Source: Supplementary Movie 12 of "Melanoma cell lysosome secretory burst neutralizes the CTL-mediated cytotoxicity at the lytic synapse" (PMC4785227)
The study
The authors film human melanoma cells (D10 line) in contact with cytotoxic T lymphocytes (CTL) in vitro, and test what the melanoma cells' late endosomes/lysosomes do during the encounter.

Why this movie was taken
It is the knockdown condition of a set that also has non-targeting shRNA controls. The D10 cells carry shRNA against SNAP-23, a SNARE protein known to mediate lysosomal vesicle exocytosis, and were pulsed with the viral peptide that the CTL recognise. CTL were preloaded with CMFDA (green). Avidin-sulforhodamine (8 µg/ml) is in the medium; it binds serglycin proteoglycans exposed at the cell surface when vesicles are exocytosed, and is shown as a pseudo-colour intensity scale. Grey is transmitted light. Live spinning-disk confocal; single panel; clock at upper left (read as min:s), 00:00 on the first frame and 12:16 on the last. The fields of the first and last frames look different, so the file may join more than one clip (unsure). Scale bar 5 µm.

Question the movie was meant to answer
Does avidin signal on SNAP-23-silenced melanoma cells change when CTL contact them, and if so when and where?

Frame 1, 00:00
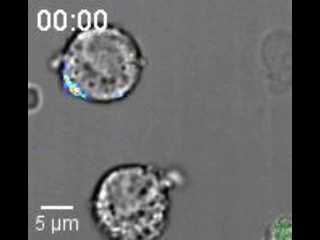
Two melanoma cells sit apart, rounded and not yet touched by a killer cell; the only clear CMFDA-loaded CTL is at the edge of the field, well away from both. The melanoma cells carry the viral peptide on their MHC class I, so a CTL that touches one should recognise it, form a synapse and release perforin and granzymes there. Perforin pores damage the target membrane, and in other cells the resulting calcium influx makes lysosomes fuse with the plasma membrane, a step that uses SNAP-23. Fusion would expose vesicle serglycin for avidin to bind, so avidin reports where the melanoma cell has exocytosed. The experiment asks whether that response survives when SNAP-23 is silenced.

At baseline the cells differ. The upper cell already has a strong avidin patch along one side of its margin and a much fainter spot on the opposite flank, although no CTL is in contact; the lower cell shows none. Both signals probably reflect earlier or spontaneous exocytosis, residual SNAP-23 or local membrane damage, so only signal that is new and at a contact will count as a response. Both cells are granular with small surface protrusions, but their smooth, intact outlines give no clear sign of dying.

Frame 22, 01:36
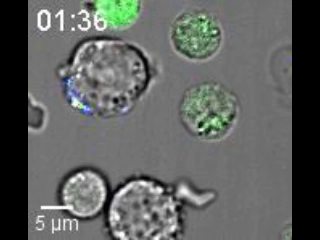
CTL are now settling onto the melanoma cells, but none has clearly formed a synapse. Out-of-focus spheres hang beside the upper melanoma cell at 00:24 and over the lower one at 01:28, and within 8 s a sharp, rounded T cell stands close by, so these cells are probably dropping in from the medium rather than crawling. One CMFDA-loaded CTL lands beside the upper cell and another comes very near its margin by 01:04, but a narrow gap remains at 01:36. A small, weakly labelled round cell, possibly a poorly loaded CTL, now abuts the lower melanoma cell.

No new avidin signal appears at either site, so there is no sign of exocytosis there yet. This does not test SNAP-23, because antigen recognition and perforin attack may not have begun. The old avidin patch stays on the side facing away from the CTL, and the faint spot on the opposite flank is steady for about a minute before dimming, as expected of already exposed serglycin rather than continuing release. The upper cell briefly extends thin ruffles, and the lower cell's flexible appendage swings about; both margins otherwise look intact.

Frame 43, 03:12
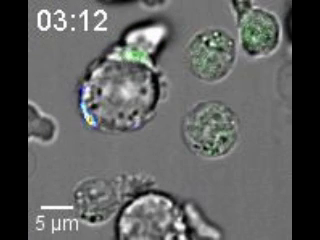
A CTL has now engaged the upper melanoma cell and is probably building an immune synapse. From a rounded state beside the target, the CMFDA-labelled cell touches it, then by 02:40 grips it with a broad base and trails a tail. By 03:12 its labelled part is a thin band spread along the melanoma surface. This fast change, within about 30 s, fits antigen recognition driving actin-based spreading, which would position lytic granules facing the target, though neither recognition nor granules are visible here.

The weakly labelled cell by the lower melanoma cell first separates, then sends out a protrusion that becomes a broad ruffled sheet against it. This active probing supports its identity as a T cell.

No new avidin signal appears at either contact. With firm contact under a minute old, perforin attack may not have started, so this is not yet evidence of a SNAP-23 block. The old patch persists away from the synapse with its peak strong again, so the weakening I noted earlier was probably fluctuation.

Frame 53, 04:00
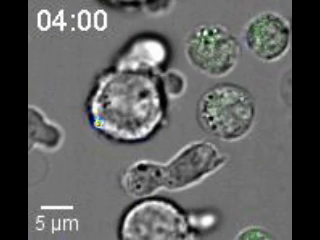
The CTL on the upper melanoma cell keeps its hold, so the target stays exposed to possible attack. Its CMFDA band disappears from the contact after 03:44 while the cell body remains attached. With the melanoma outline also changing focus, the CTL has probably shifted out of the confocal plane rather than lost its dye.

Beside the contact, small transient bulges on the melanoma margin give way at 04:00 to a rounded protrusion about 3 µm wide. It may be a bleb, where membrane detaches from the actin cortex, as perforin damage can cause; spontaneous blebbing or a CTL protrusion are alternatives. No avidin appears there. As the focus changes, the old patch shrinks from an arc to one strong spot and the faint spot on the opposite flank drops out, with no sign of fresh exocytosis.

The weakly labelled cell polarises, crawls over the lower melanoma cell and leaves only a narrow gap, elongated and pinched at the waist. Its earlier ruffling was therefore probably exploratory migration, not the start of a stable synapse. At 03:28 faint avidin marks its narrow rear, probably the uropod, so avidin is not specific to melanoma exocytosis.

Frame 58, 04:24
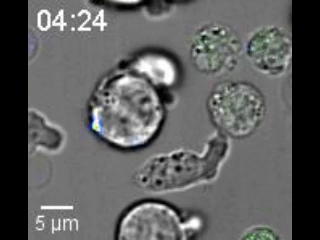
The attached cell, probably the CTL, is still remodelling its hold on the upper melanoma cell rather than settling into a fixed synapse. Its body slides around the target's shoulder and flattens from an upright lobe into a crescent. The old avidin patch barely moves, so the CTL is probably crawling rather than being carried by a rotating target. The rounded protrusion I called a possible bleb collapses against the margin within 8 s, then persists as a short stub beside the advancing CTL body. It was more likely a CTL pseudopod, so it is not good evidence of perforin damage.

No avidin rise appears under the CTL. A faint trace along the target's opposite margin remains near the weakest detectable level, too slight to call exocytosis.

The weakly labelled cell fans out its front, then sends a narrow pseudopod toward a CMFDA-loaded CTL, reaching it or nearly so by 04:24. Dark granules remain in its rear body, as in a polarised, migrating T cell, and it is leaving the lower melanoma cell unengaged.

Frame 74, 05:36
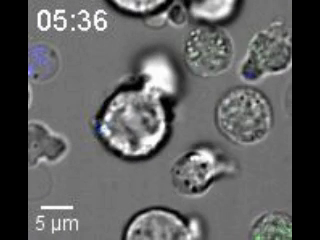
The attached cell, probably the CTL, keeps hold of the upper melanoma cell but reduces its grip: its crescent on the target's shoulder draws up into an upright lobe on a narrower base. The melanoma margin roughens, most clearly by 05:12, with small knobs even away from the contact, and at 05:28 a rounded bulge about 2.5 µm wide stands beside the contact. This is probably the start of blebbing, though ruffling or the focus shift could explain the knobs. No avidin appears at the contact, and the old patch falls to about a tenth of its pre-contact signal at 04:56 before partly recovering, in step with the changed focus.

A second large cell nearby also bears a bleb at 04:32 and again at 05:28. A rounded T cell stands beside it and shows CMFDA at 05:12, so that cell may be meeting a CTL too.

Avidin gathers at the narrow pole of another CTL as it elongates. That pole is probably its uropod, carrying serglycin from its own granules. A pale round cell at the field edge shows diffuse avidin, perhaps because its membrane is leaky. The weakly labelled cell retracts its pseudopod, rounds up, then repolarises, still searching.

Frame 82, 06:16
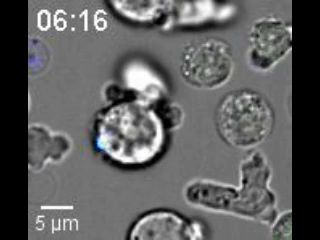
Blebbing of the upper melanoma cell is becoming more dynamic while the probable CTL stays attached, which strengthens the case for membrane or cortical injury. A rounded bleb about 3 µm wide swells on the flank by 05:52 and is largely drawn back by 06:00; by 06:16 fresh blebs flank the contact on both shoulders. Such speed fits pressure pushing membrane off a weakened cortex, with actomyosin probably rebuilding beneath it and pulling it back. Perforin-driven calcium entry could trigger this, but melanoma cells also bleb spontaneously. The cell body has not swollen or collapsed. On the second large cell, a bleb also persists to 05:52, and an out-of-focus body, probably the CTL seen beside it, lies stretched against it by 06:08.

No new avidin appears at the upper cell's contact or on its blebs. After more than three minutes of attachment this is more informative than before, and consistent with impaired lysosomal exocytosis, though a perforin hit remains unproven and much of the contact may lie outside the plane. The old patch brightens again, within its earlier range.

The weakly labelled cell stretches into a migrating T cell with a broad, later branching front and a granule-filled uropod, still without a target. Avidin at the other CTL's uropod fades.

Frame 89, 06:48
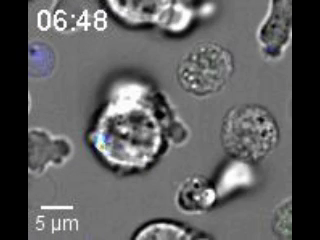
The upper melanoma cell is now blebbing over more of its surface while the probable CTL holds on. The bleb on one shoulder swells to about 5 µm long by 06:24 as the opposite one retracts. By 06:40 smaller blebs line both flanks, and by 06:48 another projects lower on the first flank and the far margin has roughened. This spread suggests that cortical weakening or contraction is no longer confined to the synapse, as calcium entry through perforin pores could cause, though the pores remain unproven. The probable CTL draws in, then flattens broadly against its target by 06:48.

No avidin appears at the contact or on the blebs. The old patch brightens, with faint signal extending inward from it, but away from the CTL and against a fluctuating baseline, so I would not call it contact-triggered exocytosis.

The weakly labelled T cell lifts its front out of focus and swings it toward a CMFDA-labelled CTL, its granular rear rounding behind a narrow waist. Avidin returns to the other migrating CTL's uropod.

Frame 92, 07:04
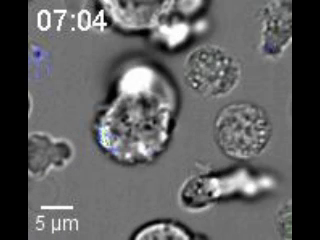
The upper melanoma cell has shifted from scattered small blebs to one large bulge beside the attached, probable CTL. Within 8 s a smooth dome several micrometres across fills the shoulder next to the contact, and by 07:04 it reaches further down that flank, while the smaller bleb lower down shrinks and disappears. The dome looks clear, with the dark granules staying in the cell body, as expected if pressure drives fluid cytoplasm under membrane detached from its cortex. One large bleb can relieve pressure that had fed smaller ones. A spreading CTL lobe is the main alternative, because the probable CTL draws into a compact round body right beside it.

No avidin gathers on the dome or at the contact. The old patch drops in peak and spreads slightly along the margin, within its earlier fluctuation.

The weakly labelled T cell stretches its knobbly front past the neighbouring CTL without holding on, so that meeting was passing contact.

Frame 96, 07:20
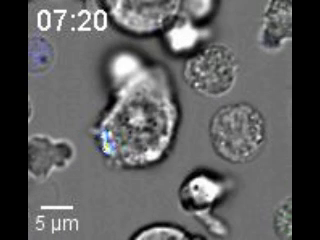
The probable CTL is still attached to the upper melanoma cell but is reshaping its hold: its compact lobe stretches by 07:12, then by 07:20 stands about 3 µm farther out as a ball joined by a sloping neck. At about 4 µm across, the ball is roughly half as wide as nearby rounded CTL, so it is probably only part of that cell. The dome beside it, which I favoured as one large bleb, now draws into an angular, tapered sheet continuous with the neck. A pressure-driven bleb should stay rounded, so a spreading CTL lobe has become at least as likely, weakening the evidence for injury. The flanks also look smoother, so blebbing has not escalated.

Avidin flickers at 07:12 on the margin opposite the old patch and is gone by 07:20. A faint spot lay on this same flank before any CTL contact, so it is probably old serglycin passing through the focal plane. None collects at the contact, and the old patch regains its strong peak. There is still no contact-triggered exocytosis.

The weakly labelled T cell swings its front away, then bunches up with a thin process, again without a target.

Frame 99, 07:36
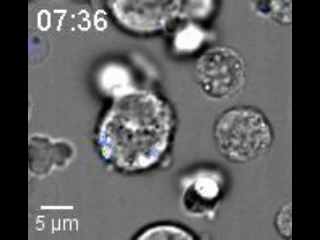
The probable CTL is now pulling in its spread lobes while keeping a narrower foothold on the upper melanoma cell. Its ball swells to about 5 µm and settles back toward the target as the angular sheet draws in, leaving by 07:36 a thin process standing free beside it. Once that sheet clears, the melanoma shoulder underneath is round and granular, so the clear dome I first called a large bleb was probably CTL membrane, although a quickly retracted bleb would leave the same outline. The firmer signs of injury are the smaller blebs. One of these now projects at the margin farthest from the CTL.

Faint avidin returns on the flank opposite the old patch and lasts two frames. It lies where a faint spot sat before any CTL contact and is no brighter than that spot was, so it is probably the same exposed serglycin coming back into focus. None appears at the contact. The old patch dims within its usual range.

The weakly labelled T cell withdraws its long process and rounds up, still unengaged. Avidin concentrates again at the migrating CTL's uropod.

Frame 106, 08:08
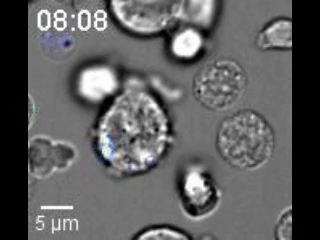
The probable CTL is loosening its grip on the upper melanoma cell and may be starting to detach. The neck under its rounded lobe shortens by 07:52 and is no longer visible at 08:00, while the lobe shifts about 3 µm sideways and rests by the target's shoulder. Its thin free process swings over the target and ends as a curved rod on the other side. As the neck goes, the melanoma cell turns from round to pear-shaped, its tip rising under a blurred cap. Pulling through a remaining adhesion could do this, but so could a melanoma protrusion or CTL membrane out of focus. Only small knobs remain on the flanks, so injury is not escalating.

No avidin appears at the tip. The faint signal opposite the old patch recurs through 08:08, varying from frame to frame but never exceeding the spot seen there before contact, so it does not report new exocytosis. The weakly labelled T cell's forked front nearly touches that margin at 07:52, then retreats; the signal came first, so this probe did not start it. The old patch spreads slightly inward without a clear rise.

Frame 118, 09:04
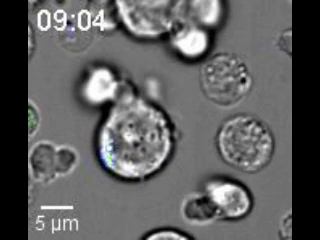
The probable CTL is renewing its hold on the upper melanoma cell rather than detaching, so my reading at 08:08 was premature. Its lobe first edges away from the target, but by 08:32 a tapered neck joins it to the melanoma cell's raised tip. The lobe then draws closer, and by 09:04 a small clear bulge sits at the junction. The tip leans toward the lobe as the neck appears, which fits tension through a surviving adhesion; the bulge could be CTL membrane or a melanoma bleb. The melanoma body rounds up below the tip and its far margin smooths, so injury is not progressing.

No avidin appears at this junction. The faint signal opposite the old patch is lost by 08:24 apart from a trace at 08:56, so it did not build into sustained exocytosis, while the old patch persists.

The weakly labelled T cell rounds up, then reverses polarity: a new front emerges facing away from the melanoma cell by 08:56 and swells within 8 s as the granular rear shrinks, suggesting rapid cytoplasmic flow forward.

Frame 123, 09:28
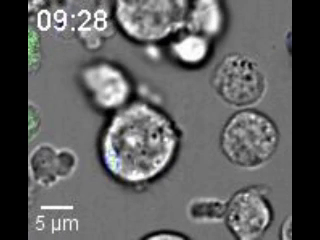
The probable CTL is turning its thin tether on the upper melanoma cell back into a broader foothold. By 09:12 its compact lobe has spread and reached down to the target's shoulder with a small knob. The clear bulge at the junction is no longer separate, so it was more likely CTL membrane than a melanoma bleb. By 09:20 the cell is a two-lobed body lying close to the target, and by 09:28 it has drawn into a thicker, rounder one. The melanoma tip sinks and the cell rounds up, as expected if the tether's pull has eased. Only small knobs dot its margin, so injury is not progressing.

No avidin appears at the renewed contact, and the old patch persists without growing.

The weakly labelled T cell keeps moving away from the melanoma cell. Its front rounds, tapers, then swells, with dark granules now inside it, while the rear stays nearly in place and is drawn into a rod about 5 µm long. Cell contents are probably flowing forward faster than the uropod can release.

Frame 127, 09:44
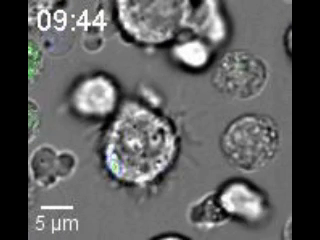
The upper melanoma cell now shows fine, hair-like processes around its lower margin and flanks, the longest about 3 µm. They are probably filopodia or retraction fibres anchoring it to its surroundings. They are sparse at 09:36 and appear on several sides together by 09:44, while granules in neighbouring cells change focus and CMFDA returns in one CTL, so the plane has probably shifted to reveal them rather than all growing at once. Being thin and unswollen, they are not blebs and do not add to the case for injury.

The probable CTL draws its two lobes into a single round body and rolls or crawls down the target's shoulder, as the melanoma tip rises again beside it. It stays close, but a firm synapse is not evident. No avidin appears there; the old patch only condenses toward one spot.

The weakly labelled T cell's front first compacts, then lengthens and lifts out of focus. Its rod-like rear shortens, then widens with granules, so the forward flow I inferred was not one-way.

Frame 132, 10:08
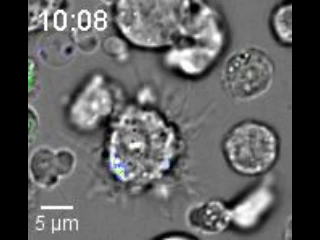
The upper melanoma cell is probably contracting between attachment points, because the fine processes now radiate on nearly every side. Some reach about 8 µm by 10:00, as the body pulls into an angular shape, then rounds by 10:08 with a rough margin. Straight fibres around a rounding cell fit retraction fibres held at adhesions, although a focal plane closer to the substrate could also make them easier to see.

Avidin returns on the flank opposite the old patch at 09:52 and is still there at 10:08. It lies where a faint spot sat before any CTL contact and is no stronger than that spot was, so the shifted plane has probably brought old serglycin back into view; slow exocytosis or local damage is not excluded. It is far from the probable CTL, which points a short process at the target by 10:00 and flattens beside its shoulder by 10:08 with a ruffled fringe between them. No avidin gathers there.

The weakly labelled T cell's granules collect in a rear ball behind a narrow waist as its front elongates, so contents have moved rearward again.

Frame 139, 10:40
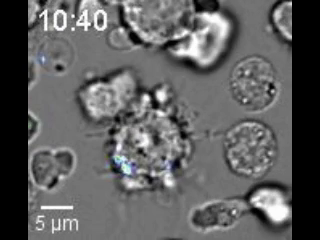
The attached cell is now better supported as a CTL, because CMFDA appears inside its body at 10:24, although it leaves the plane again by 10:32. It is re-engaging the upper melanoma cell: it rounds against the shoulder, then by 10:40 pushes a second lobe along the target toward its tip, probably by renewed actin-driven spreading.

The melanoma margin roughens at the same time. Long straight fibres at 10:16 give way to short, knobby stubs and beaded strands, and by 10:40 small knobs crowd the CTL-facing side while a broader bulge projects at the far margin. Fibre retraction and renewed blebbing from a contracting or injured cortex could explain this, though changing focus contributes and perforin attack remains unproven.

No avidin gathers beneath the CTL. The spot opposite the old patch peaks at 10:24, only slightly above its brightest before contact, then halves by 10:40, and the old patch fluctuates as before, so contact-triggered exocytosis is still not seen.

The weakly labelled T cell's granules move forward into the waist by 10:32, and its rear lengthens.

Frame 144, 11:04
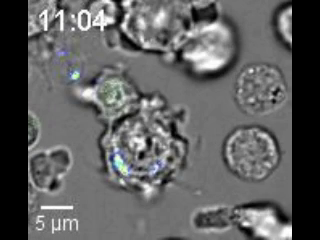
The CTL is now firmly re-engaged with the upper melanoma cell and polarised on it. Its two lobes merge by 10:48, it spreads down the target's shoulder by 10:56, and by 11:04 it has a ruffled fringe and a tapered foot along the melanoma flank, with a tail pointing away. CMFDA returns in its body, settling its identity as a CTL. This layout fits actin-driven spreading at the contact and a trailing uropod, although granule delivery is not visible.

The melanoma's surface remains active: the knobs near its tip shrink or merge, while its margin becomes a wavy, clear rim with a small protrusion. Ruffling or a changed focal plane explains this better than advancing injury.

No avidin appears beneath the CTL. The spot opposite the old patch almost disappears at 10:56, then returns at 11:04 about as bright as at 10:24. Such jumps within 8 s, in a place already marked before contact, fit old serglycin moving through the focal plane. The bright avidin spot near the CTL's tail sits on the pale, probably leaky cell, and is not melanoma exocytosis.

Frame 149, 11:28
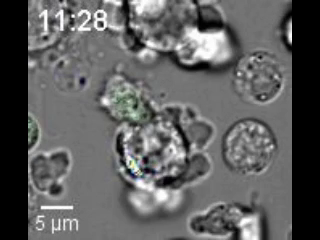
The upper melanoma cell has begun violent blebbing, the strongest sign of injury so far, and it follows closely on the CTL's renewed grip. Small clear bulges appear on both flanks at 11:12. By 11:20 a smooth bleb about 10 µm long runs along the margin farthest from the CTL, with others on the adjacent flank. By 11:28 that large bleb has drawn back or shifted into out-of-focus lobes, while those on the flank reach 4–5 µm. The blebs exclude granules, and the granular body rounds up smaller, as expected if a contracting cortex drives fluid cytoplasm under detached membrane. Calcium entry through perforin pores probably triggers this, though pores are not visible; the ruffling I favoured at 11:04 may have been its beginning.

The CTL loses its tail and flattens broadly against the target, which fits a firmer synapse. Yet no avidin gathers there or on the blebs. The signal opposite the old patch fades by 11:20, and the old patch persists without growing. Blebbing without new avidin is what blocked lysosomal exocytosis would predict.

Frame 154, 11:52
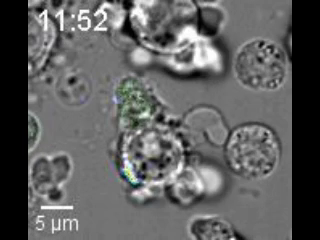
The upper melanoma cell is probably losing its membrane barrier, because its blebbing has moved from solid-looking bulges to a pale balloon. On the flank near the CTL, the blebs first shrink to small knobs by 11:36. A grey bleb then refills and a fainter, thin-walled bubble appears outside it at 11:44. By 11:52 a pale balloon about 7 µm across reaches the neighbouring cell. Its interior looks almost like the medium, so its cytoplasm is probably dilute, as expected if water and ions enter through a damaged membrane that has lost cortical support. Lobes at the far margin still change shape within 8 s. Perforin fits this timing, though it is not visible. The second large cell nearby also blebs, but it too has an out-of-focus body pressed against it that is probably a CTL, so its blebbing does not argue against attack.

The CTL stays attached and swings more upright, briefly extending a thin process. Faint avidin appears on its side by 11:44, away from the target. None gathers at the contact or on the balloon; the old patch recovers from its low at 11:28 but stays below its level before contact, so even this injury brings no clear exocytosis at the contact.

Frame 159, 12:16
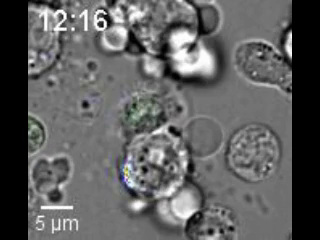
The upper melanoma cell's damage is moving from active blebbing toward passive swelling. Its two-lobed balloon rounds into a sphere about 6 µm across by 12:08, and by 12:16 the interior nearly matches the medium. This fits dilute fluid under membrane no longer shaped by the cortex. The folded blebs at the far margin also become smooth and round, as expected if cortical recoil is failing there. The granular body stays intact and shows no diffuse avidin like the leaky cell, so full rupture is unlikely. The second large cell, also with a probable CTL against it, gains blebs too. Perforin remains a probable rather than proven cause.

The CTL draws down from an upright body into a compact mound, spreading a ruffled sheet with granules along the target's shoulder, so it remains engaged. The weakly labelled T cell, compact again, now abuts the swollen blebs at the far margin, its first close approach to this target since 07:52.

Even so, no avidin gathers at the contact, and the old patch dims at 12:08 and recovers by 12:16. The target therefore shows injury without visible contact-triggered exocytosis, consistent with a need for SNAP-23; only the non-targeting controls can show that the silencing is responsible.

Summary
A CTL that recognises viral peptide on a melanoma cell can deliver perforin at the synapse. In other cells, calcium entering through membrane damage drives lysosome fusion, which should expose serglycin to avidin and may help protect or repair the target. Here the melanoma cells have SNAP-23 silenced. The upper cell carried a strong avidin patch on one side and a faint spot on the opposite flank at 00:00, before any CTL touched it. A CTL engaged it by 02:40, then repeatedly spread, thinned its hold and renewed it; CMFDA at 10:24 and 11:04 supported its identity. Small blebs appeared from 05:28, but the large dome at 07:04 was probably CTL membrane. After the CTL re-engaged firmly at 11:04, violent blebbing followed by 11:20, then a pale balloon by 11:52 that was spherical at 12:08–12:16. This fits membrane injury, probably by perforin, although perforin itself was not visible. A second large cell with a probable CTL against it also blebbed. The weakly labelled T cell repeatedly repolarised without forming a stable synapse.

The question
Largely answered for this cell: avidin did not rise at the CTL contact after first engagement, during renewed spreading (10:40–11:04), or through blebbing and ballooning (11:20–12:16). The old patch fluctuated away from the synapse. Weak signal on the opposite flank (07:12–08:08 and 09:52–11:12) recurred where the faint spot lay at 00:00–03:28 and scarcely exceeded it, so it is probably old serglycin moving through the focal plane. By contrast, in the non-targeting shRNA control of this set (Supplementary Movie 14), avidin appears at the contact about 3 min after a CTL arrives and stays to the end; in unsilenced pulsed D10 cells (Movie 6) it rises about 2 min after contact. In unpulsed cells (Movie 7), CTL stay for 31 min without target blebbing or avidin gathering at the contact. Silencing is thus a good explanation for the missing response. The limits are one clearly followed target, a CTL that is mostly out of the focal plane between 03:52 and 10:56, so avidin there could be missed, and a recording that ends 72 s after the firm regrip at 11:04, sooner than the controls respond.

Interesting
First, the old avidin patch stays on one side of the melanoma cell from 00:00 to 12:16, although it falls to about a tenth at 04:56 as the focus changes. Serglycin may be tethered there, or a local source may replenish it. Persistence is clear, mechanism uncertain. Photobleaching the patch, or chasing it with a second avidin colour, would separate retention from new exposure.

Second, avidin recurs at the narrow rear of migrating T cells, in one CTL (05:36, 06:48, 07:36) and in the weakly labelled cell (03:28). Serglycin exposed by earlier degranulation may be swept into the uropod, or avidin may be endocytosed there. I am fairly confident of the location, not the source. Serglycin-deficient CTL, surface quenching and a LAMP-1 antibody would test this.

Third, severe blebbing comes more than eight minutes after first engagement but soon after regrip. Lethal delivery may need a later, firmer contact, or damage may build over several hits. Confidence is low, because this is one target. Calcium and propidium iodide imaging with labelled lytic granules, comparing perforin-deficient CTL and unpulsed targets, would test this.

